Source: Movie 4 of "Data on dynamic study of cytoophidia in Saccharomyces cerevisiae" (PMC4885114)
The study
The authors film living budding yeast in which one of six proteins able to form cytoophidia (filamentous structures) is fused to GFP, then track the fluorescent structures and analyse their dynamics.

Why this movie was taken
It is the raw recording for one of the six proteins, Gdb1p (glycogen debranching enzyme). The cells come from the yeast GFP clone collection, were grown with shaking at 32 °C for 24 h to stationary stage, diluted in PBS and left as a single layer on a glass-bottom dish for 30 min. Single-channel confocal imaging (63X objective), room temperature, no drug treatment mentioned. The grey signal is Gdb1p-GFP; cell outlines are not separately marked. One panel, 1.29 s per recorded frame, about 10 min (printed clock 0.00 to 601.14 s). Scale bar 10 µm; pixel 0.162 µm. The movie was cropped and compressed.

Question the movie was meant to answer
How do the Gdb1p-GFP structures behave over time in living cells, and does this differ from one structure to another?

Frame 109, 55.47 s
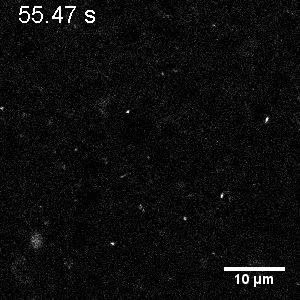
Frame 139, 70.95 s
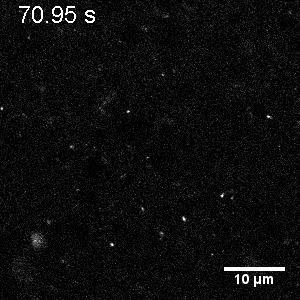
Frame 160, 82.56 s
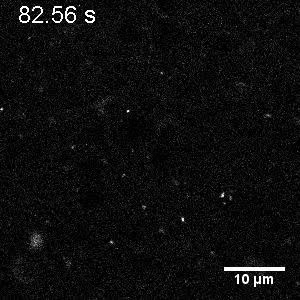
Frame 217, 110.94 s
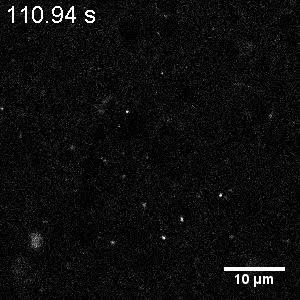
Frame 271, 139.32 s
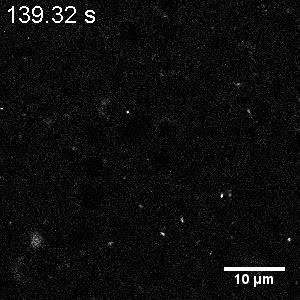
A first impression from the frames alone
The right-edge filament works its way around a curved edge over minutes, then backs up. Seen: besides its fast rocking, the bright right-edge assembly shifts its mean position along a curve. Between about 55 s and 461 s its sites span roughly 3 to 4 µm of arc (my estimate from the contact sheets), and by 503 to 531 s it lies part of the way back. The notes describe short stretches of this, not the whole path. Inference: movement may be nearly one-dimensional in thin cytoplasm beside a vacuole. The long one-way phase could be chance, slow flow, or rotation of the cell or vacuole. Identity is uncertain from about 200 to 310 s, when the filament is mostly out of focus.

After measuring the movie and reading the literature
Two filaments in one yeast cell turn together
In one yeast cell, an enzyme filament that creeps around a dark disc, probably the vacuole, moves in step with a second filament on the opposite side for the last five minutes of the movie, so at least part of its path is probably the cell or its contents turning rather than the filament moving alone.

The first reader saw a Gdb1p-GFP filament work its way around a curved edge and then back up. That path is real, in one cell. The time-averaged movie shows a bright arc on the rim of a dark disc, very probably the vacuole, though no dye marks it. Positions fit a circle of 1.86 µm radius, spread 0.13 µm across the rim and 3.8 µm along it. The filament starts mid-arc, swings to about -35° by a minute, reaches +63° at 440-470 s and retreats to +34° by 540 s. It is out of focus from 178 to 316 s, so identity across that gap is unproven.

The long one-way phase needs no motor or flow. Successive steps are slightly anti-correlated, and diffusion at the measured rate covers this range in 43% of simulated runs.

A dimmer filament sits on the opposite side of the disc. After 300 s the two turn in the same sense, scan by scan (r=0.77, n=25; r=0.75, n=18). Time-shifted controls do not reach this, the choice of centre does not matter, and drift would give the opposite sign. Two limits matter. Before 200 s co-motion is not shown (n=10, p=0.15), so the early swing remains unexplained. And the turning is not rigid: the angles share 62% of their variance, leaving room for each filament's own motion.

This is one cell. Of eight sites in six movies where filaments face each other across a dark disc, one is clear, one Asn1p cell is ambiguous and six do not show it. Single filaments follow rims in three other movies, by eye only.

What turns is untested. The cells were simply settled in PBS on glass, and the angular rate is about a tenth of my estimate for a free sphere, so slow rocking of the whole cell is the plainest cause. Turning of the contents inside a still wall is also possible; a test of outline against interior did not settle it.

The source paper pools trajectories (Gdb1p slope 0.55) and mentions neither rims nor rotation. A later paper from the same group says budding-yeast cytoophidia are not actively transported, which agrees. The practical caution is modest: in such a cell, a diffusion coefficient measured in the image plane would mix filament motion with turning. Deciding experiment: cell-wall stain plus vacuole dye, on concanavalin A-coated and bare glass.

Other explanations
1. Independent one-dimensional diffusion in thin cytoplasm beside the vacuole (the first reader's main idea): about 15% as the main cause after 300 s; fully open before 200 s. For: thin rim, no persistence, 38% of angle variance not shared. Against: scan-by-scan co-motion after 300 s. It probably adds to shared rotation.
2. Directed transport or steady flow: about 2%. Against: reversals, negative step autocorrelation, range normal for diffusion; Li 2018 states that S. cerevisiae cytoophidia are not actively transported.
3. Stage drift or scan jitter: <1%. Opposite sign expected, and other spots do not follow.
4. Both spots belong to one curved structure passing out of focus: about 10%, within the main reading. It would also co-rotate and cannot be excluded from one plane.
5. Different filaments before and after 178-316 s: possible, untested. The co-motion result after 300 s does not depend on it; the full path does.

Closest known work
Nearest opened paper: PMC4885114, same movie: pooled subdiffusion. Left as new: the rim-bound path and co-motion of two filaments in one cell.
PMC6292696, Li 2018 (passages read): S. pombe cytoophidia carried on actin by Myo52; states that S. cerevisiae ones are motile but not actively transported, which agrees with no persistence. Its 'rotation' is of the filament itself.
PMC12934586, 2026 preprint (passages read): Ura7 foci and filaments overlap a vacuole marker; fits rim positions; other enzyme, no motion in the passages read.
PMC4811765 (passages read): starvation enlarges vacuoles and cuts cytoplasmic space by about 30%, which fits a thin rim; those cells were on concanavalin A.
PMC4850707 (passages searched): dormancy-related solid-like cytoplasm, from its abstract; nothing on rotation in the passages returned.
Seven further searches gave no report of co-rotating filaments; this covers titles and abstracts of open papers only. Thermal turning of loosely held cells is ordinary physics (established knowledge).

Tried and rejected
Directional persistence: none. Drift or jitter: rejected. Co-rotation as a general rule: not supported; near pairs have medians near zero and 6 of 8 disc-spanning sites lack it. Early co-motion (<200 s): not significant. Ambiguous Asn1 cell: perpendicular rho -0.30, -0.44, -0.33, then -0.12 at 10 s, with strong along-chord co-motion (0.86-0.90) not expected from pure rotation. Whole cell against interior by outline ellipse: mixed, correlations from -0.86 to 0.99, distorted by bright filaments and round cells. No outline beyond the rim is measurable in the target cell. Filament alignment with the rim: loose, median 62° to the radius, n=118.

